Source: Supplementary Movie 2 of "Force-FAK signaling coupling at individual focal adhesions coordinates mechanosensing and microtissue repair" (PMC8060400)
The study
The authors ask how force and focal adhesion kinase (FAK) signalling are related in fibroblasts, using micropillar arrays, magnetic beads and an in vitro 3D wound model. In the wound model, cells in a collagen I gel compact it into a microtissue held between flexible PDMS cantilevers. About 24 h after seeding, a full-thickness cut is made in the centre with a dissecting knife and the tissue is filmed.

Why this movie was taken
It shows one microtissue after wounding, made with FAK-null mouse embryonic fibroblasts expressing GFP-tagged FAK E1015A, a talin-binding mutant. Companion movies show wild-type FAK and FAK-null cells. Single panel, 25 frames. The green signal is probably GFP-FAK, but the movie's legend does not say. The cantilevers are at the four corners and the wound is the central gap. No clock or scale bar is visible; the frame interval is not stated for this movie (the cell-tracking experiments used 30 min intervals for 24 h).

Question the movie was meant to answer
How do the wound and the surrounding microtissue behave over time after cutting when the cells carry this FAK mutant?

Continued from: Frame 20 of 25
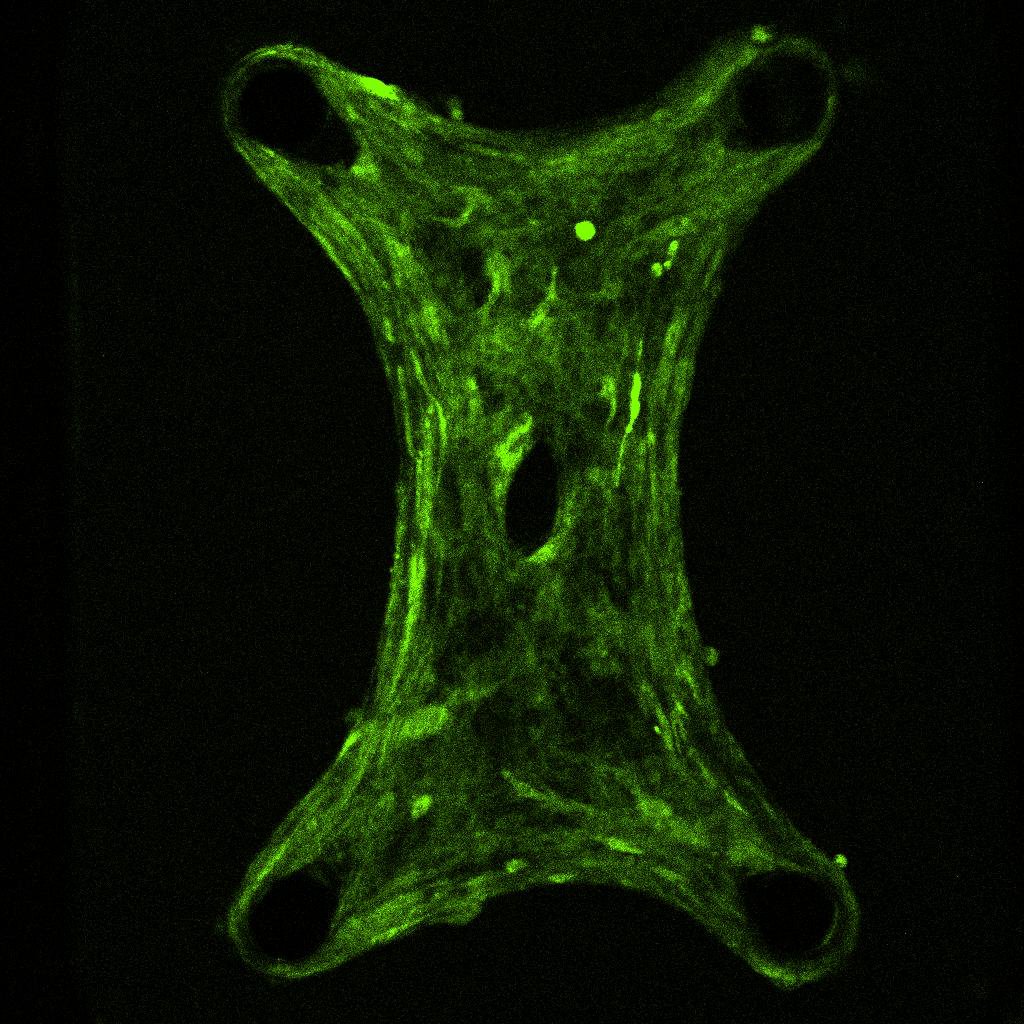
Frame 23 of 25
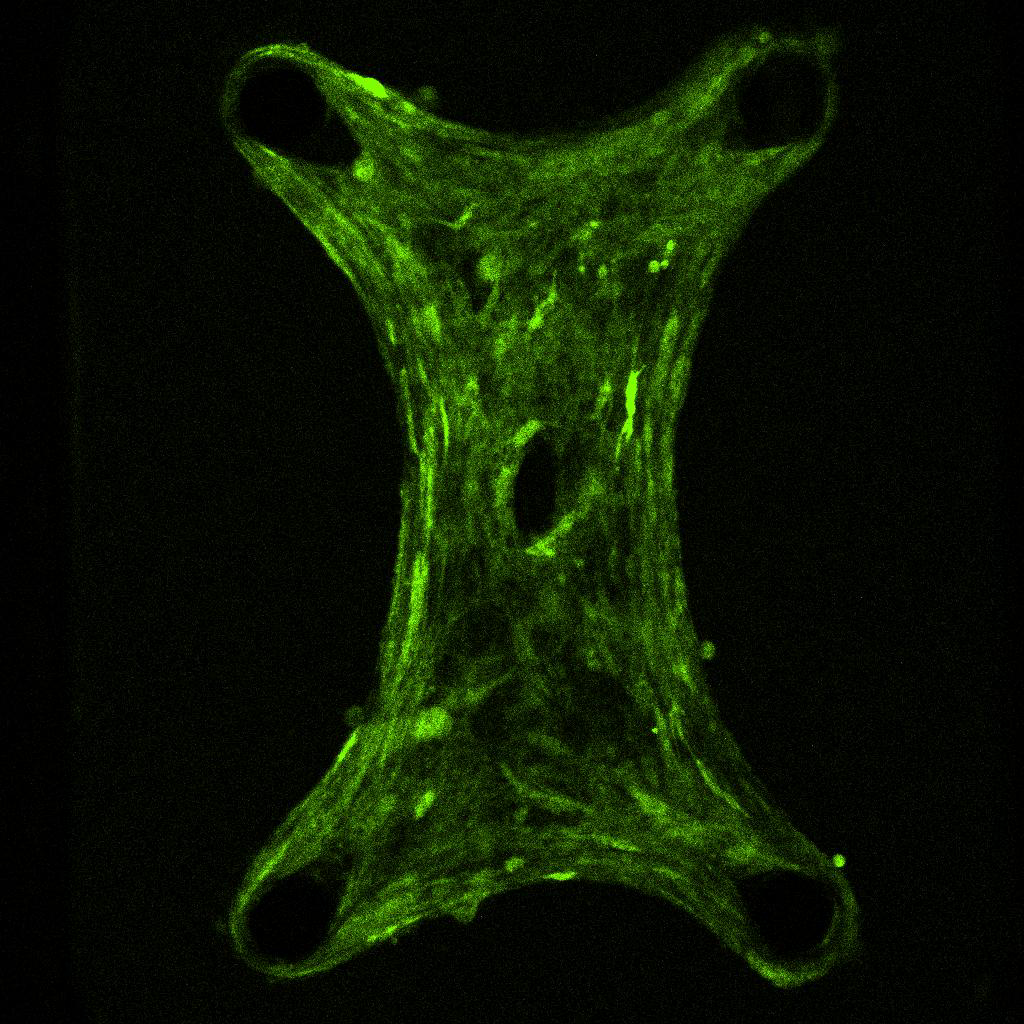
The fibroblasts keep closing the wound, mainly from the same flank and the lower tip: the gap loses roughly a quarter of its area, narrowing by about a sixth to a fifth and shortening by about a tenth, while the opposite margin and the upper tip stay almost where they were. The waist narrows by about 3% with the posts nearly still, so whole-sheet compaction probably contributes, along with local tissue gain.

At the lower tip, the crescent stretches into a straight strand running from the tip obliquely into the flank, and the margin beside the tip flattens against it. The cell had therefore not settled, as I wrote; it, or a cell beside it, probably pulls across the curve and draws in that corner. Farther up, the strand lies back from the opening, and between them the tissue beside the upper flank dims. That stationary margin is probably thinning while the opposite one advances. At the upper end, bright cell material extends over the tip again and separates from a second body on the flank. The elongated flank fibroblast partly withdraws its processes.

Far from the rim, a bright round cell becomes lobed, then breaks into small bodies. This fits apoptosis, though no death marker is present, and nothing ties it to E1015A.

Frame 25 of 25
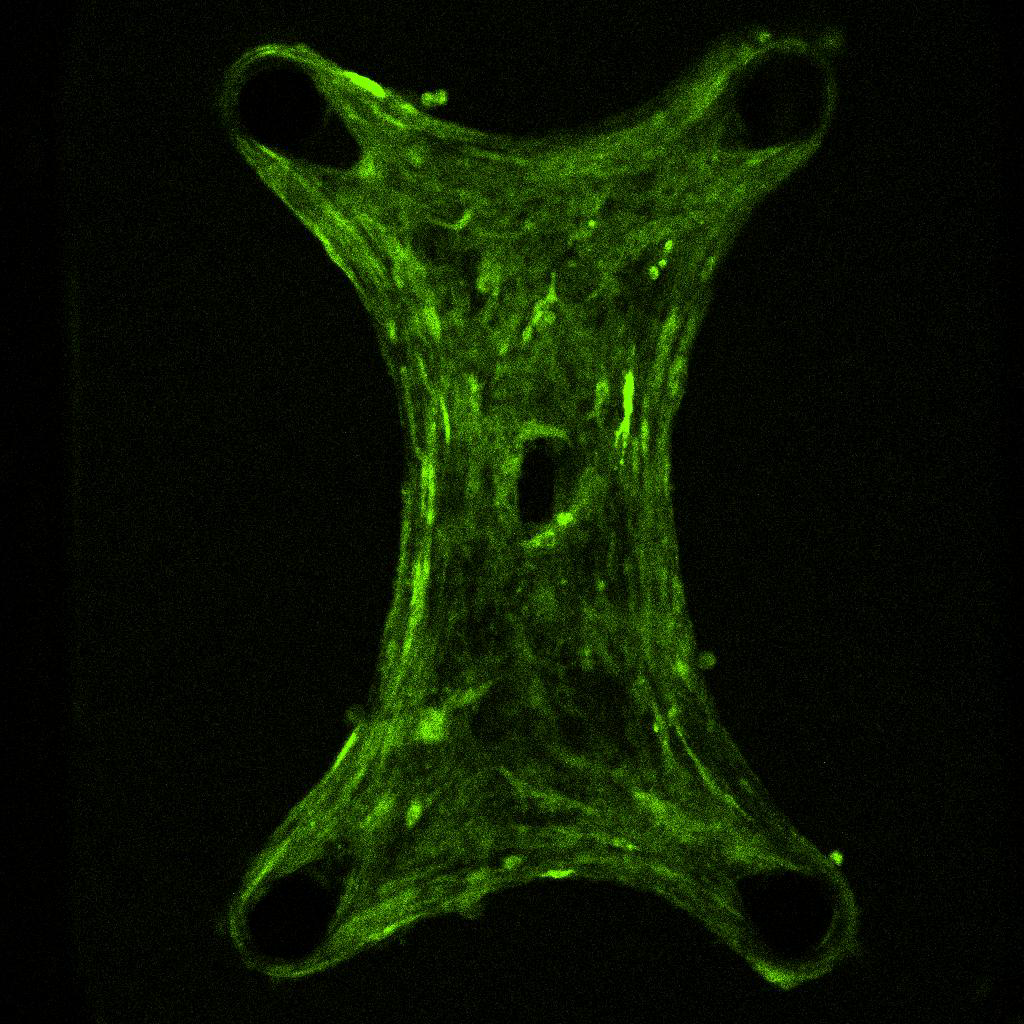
The fibroblasts are now closing the wound mainly from its ends, where cells lie across the curved tips. The gap shortens by about 15–20% over two steps and narrows by about 10%. The cell at the upper end spreads from an oblique, compact body into a thin arc spanning the tip, which flattens beneath it. At the lower end, the strand stays across the corner while its material gathers into a round body and a broader patch. Cells bridging a concave edge under tension would draw in its corners this way, though neither force nor matrix is labelled. The dim zone between the upper flank and the strand persists, suggesting thin tissue there.

The waist narrows by only about 2% and the posts hold still, so most of this shortening is local.

The wound ends at about 7% of its starting area but open. E1015A therefore permits substantial, intermittent closure, with active cell reshaping and compaction. At matching frame numbers the wild-type FAK wound closed far sooner, while the FAK-null wound stayed at about a fifth of its starting area. That suggests the mutant is slow but not equivalent to having no FAK, though it rests on one tissue each and an assumed equal frame interval.

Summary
Fibroblasts pull on collagen through integrin adhesions using actomyosin, as known from other work, making a tensed sheet anchored by four cantilevers. The frame interval is not stated, so times are frame numbers. The fresh cut (frame 1) shrank fastest at first: by frame 5 the ragged wedge was a smooth oval of about 30% of its starting area, with elongated cells and strands along its edge. From frame 5 to 14 it lost only another fifth of its area, about what compaction of the whole sheet would give, although rim cells kept turning, rounding and crawling along the margin. Faster closure resumed at frames 15–17 and continued unevenly, mainly by one flank and the lower tip advancing and, last, by both tips drawing in beneath cells lying across them. At frame 25 the gap was about 7% of its original area but still open. Meanwhile the waist narrowed steadily by nearly 30% while the posts hardly moved. Rim tension, cell migration and tissue gain probably all contributed, but none was measured. The signal fades by nearly half overall, so its dimming does not report less FAK.

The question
Largely answered for this one tissue. After cutting, a microtissue whose cells carry E1015A does not retract; it closes most of its wound, quickly at first (frames 1–5), then after a near-pause (frames 5–14), more slowly and incompletely (frames 14–25). The surrounding tissue keeps compacting, and rim cells align, migrate and reshape. The companion movies place this between the two controls. With wild-type FAK the wound is down to about 6% by frame 5 and nearly shut by frames 8–9. Without FAK it falls to about a quarter by frame 8, as here, but then stays at 22–25% to the end. All three waists narrow by about 30%, so bulk compaction does not separate them; local closure does. In other fibroblast microtissues, blocking FAK kinase activity hindered mainly the later closure, when cells build fibronectin into the gap (PMC4799373), which fits an early phase that needs FAK less. These are single tissues with differently shaped cuts, and equal frame intervals are assumed. The movie does not show force, adhesions or talin binding, and gives no absolute rate.

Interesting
Between frames 5 and 14 the waist narrows by about 12% and the gap's width and length by about 8% and 14%, so the gap scales down with the sheet rather than closing at its rim. FAK-null tissue pauses at nearly the same size, but only the E1015A wound resumes closing. Slow fibronectin assembly at the rim, or rim tension balanced by the side bands, could cause the pause. The shared pause is clear, its cause uncertain. Labelled fibronectin, and laser-cutting the rim or a side band to measure recoil, in several tissues of each genotype, would test it.

Cells lying along the rim later lie across its tips, forming a straight strand at one end and a thin arc at the other (frames 21–25). They may help close the wound by drawing in concave corners, although part of the strand lies back from the opening behind dim tissue. I am moderately confident; sparse membrane labelling, actin and collagen imaging, and wounds of set curvature would test it.

A dark pocket on the inner side of one cantilever is already present at frame 1, enlarges and becomes a sharp triangle by about frame 13, then persists. The tissue may be pulling off the post face or thinning there, so some contraction may not bend that post. The pocket is clear, its origin unsure. Z-stacks with collagen imaging and post-deflection tracking, with and without myosin inhibition, would distinguish these.

